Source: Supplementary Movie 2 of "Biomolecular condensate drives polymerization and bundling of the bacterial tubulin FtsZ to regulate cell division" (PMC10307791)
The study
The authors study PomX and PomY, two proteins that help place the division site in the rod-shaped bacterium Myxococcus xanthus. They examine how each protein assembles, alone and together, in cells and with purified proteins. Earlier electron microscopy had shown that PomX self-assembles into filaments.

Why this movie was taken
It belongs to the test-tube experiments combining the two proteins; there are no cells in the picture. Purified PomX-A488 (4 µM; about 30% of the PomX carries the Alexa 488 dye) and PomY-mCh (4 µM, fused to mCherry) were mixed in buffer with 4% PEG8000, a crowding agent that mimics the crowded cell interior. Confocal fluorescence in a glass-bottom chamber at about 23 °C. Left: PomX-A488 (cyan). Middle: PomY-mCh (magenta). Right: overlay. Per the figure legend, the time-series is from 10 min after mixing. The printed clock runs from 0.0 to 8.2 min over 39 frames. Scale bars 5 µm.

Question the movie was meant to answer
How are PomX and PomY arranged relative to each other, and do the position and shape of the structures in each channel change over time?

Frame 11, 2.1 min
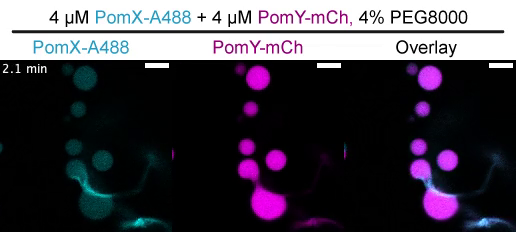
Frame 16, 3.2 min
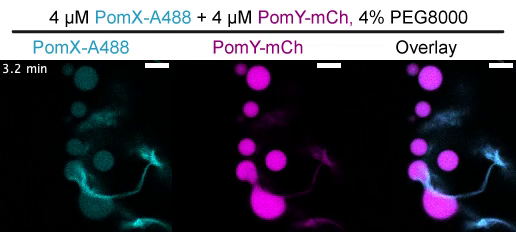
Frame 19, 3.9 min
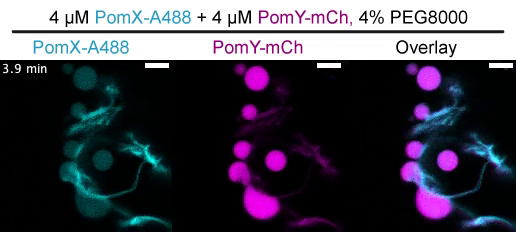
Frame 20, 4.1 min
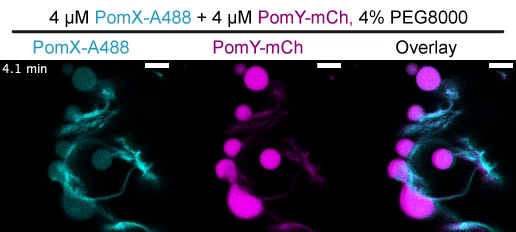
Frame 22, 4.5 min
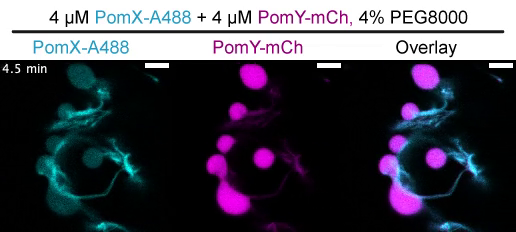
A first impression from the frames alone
The same PomX scaffold allows one fusion but blocks another for over six minutes. The tethered pair is linked by PomX from about frame 7, and PomY builds up in the neck, yet the two bodies keep a notch to the end. The pair just above merges within about a minute of closing its gap. The neck holds a dense PomX wedge, while the fusing pair has PomX along one side only. Inference: filaments lying between droplets may act as a spacer or load-bearing mesh that opposes coalescence, whereas filaments alongside them promote it. Filament geometry would then decide between fusion and arrested contact.

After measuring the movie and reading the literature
Filament-filled neck persists between two liquid protein droplets
In one pair of liquid droplets of a bacterial division protein, a filament-filled neck stays narrow for minutes while one neighbouring pair merges, but the movie cannot show that the filaments block fusion.

First, what is missing. The claim that interposed filaments block fusion needs a z-stack, FRAP across the neck, filament severing and many pairs matched for distance. None can be run on this file. It rests on one lower pair against one upper pair.

What is seen. A sedimenting PomX bundle reaches the largest and middle PomY droplets. Their centres move from 48 to about 39 px apart (10 to 8 µm) and stop. PomX fills the gap from about frame 7; PomY in the gap rises from nothing to about 49-64% of droplet display intensity by frame 22 and stalls there. The neck stays about 1 µm wide and the outline notched to the end. The middle and upper droplets close their gap at frame 24 and merge by frame 25, with little PomX at the contact point (20-39, against 128-163 in the lower neck at f11-18). The first reader's description holds for these pairs.

What it may mean. PomY alone rounded in about ten seconds in the one event measured finely in Movie 1, so a neck lasting 3.7 min or more is unlike free PomY. I infer droplets wetting a filament mesh with their shapes pinned on it.

What speaks against more. At matched PomX, the neck held no more PomY than bundles near a droplet at frames 19-25 (for example 0.45 v 0.43); the later excess includes part of the former middle droplet. A continuous liquid bridge is therefore not shown. The lower droplets stayed about 2 µm apart whereas the upper pair touched, so distance and filament placement cannot be separated. Two other pairs also waited about 20 frames before fusing. The merged crescent never rounded, so the 'permitted' fusion is shape-arrested too. One plane cannot exclude a full connection above or below. Fig. 4e labels the sequence 0-15 min while the movie clock ends at 8.2, so 'over six minutes' is uncertain.

Elsewhere. None of the three other movies has PomX. On FtsZ filaments, PomY also forms notched, tethered and beaded bodies by eye.

In print. The authors report wetting, deformation, fusion and elongation on PomX and discuss droplets versus columns on fibrous networks, but in the passages read do not analyse this neck. Networks that hinder coalescence are known for nuclear actin and simulated chromatin, capillary bridges for microtubules, and PomY in a PomX mesh in cells. What is left as new is one measured stalled neck. I score it a new case of a known kind.

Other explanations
1) Never in contact: the bundle keeps the bodies about 2 µm apart and PomY only coats it. For: the gap never closes; neck Y/X equals nearby bundles at f19-25; the M-U pair also waited about 23 frames unfused with PomX at its gap only 4-15 before f17, and the top pair waited about 20 frames. Against: bottleneck and late ratios are above bundle coat, but blur and mask weaken this. About 25%.
2) Already one body above or below the plane. For: joined at threshold 90; single plane; intermediate neck intensity could be partial volume. Against: no L area trend and a lasting notch, though pinning could explain both. Not excluded, about 25%; it overlaps with the pinned-shape reading.
3) Slow viscous or aged PomY. Against: about 10 s rounding in Movie 1; top pair merges within about two frames here. About 5%.
4) Focus or drift artefact. Explains scatter and offset at f20-21, not a neck over many frames. Under 5%.
5) Bleed-through. Authors report only mCherry into the 488 channel, very small; cannot make PomX brighter in the neck than in droplets. Under 3%.

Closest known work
Nearest: PMC10307791 (source, opened): same field; wetting, deformation, fusion and elongation reported and geometry-dependent capillarity discussed. Left as new: only the measured stalled neck in one pair beside one merging pair.
PMC8613291 (passages opened): simulated chromatin network interacting with nucleoli retards coalescence, with a thin-bridge transition state; closest in concept, but simulation of another system.
PMC4649616 (passages opened): nuclear actin mesh prevents coalescence of nuclear bodies; it keeps bodies apart, no wetted neck.
PMC13308056 (passages opened): TPX2/BuGZ capillary bridges bundle microtubules; liquid joins filaments, not filaments between drops.
PMC11725790 (passages opened): PomY condensate embedded in a porous PomX meshwork in cells; no two-droplet coalescence.
PMC10367440 (passages opened): aged MAP65 droplets appear unable to merge; gelation, different cause.
PMC8758715 (not opened, search result only): interfacial clusters stabilise condensates.

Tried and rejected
- Neck filling: null at f19-25 and contaminated by the former M body later, so not claimed.
- Straight-gap minima after f25 jump between 38 and 146; path bottleneck used instead.
- Display clipping as cause of apparent continuity: almost no pixels at or above 250.
- Drainage of M into L: no area trend, but a 2D section is a weak test.
- Waiting alone as evidence of blocking: rejected, since two other pairs waited about 20 frames and then fused. For the top pair PomX was judged from the Fig. 4e overlay, not measured.
- A second PomX example: none of the other movies contain PomX.

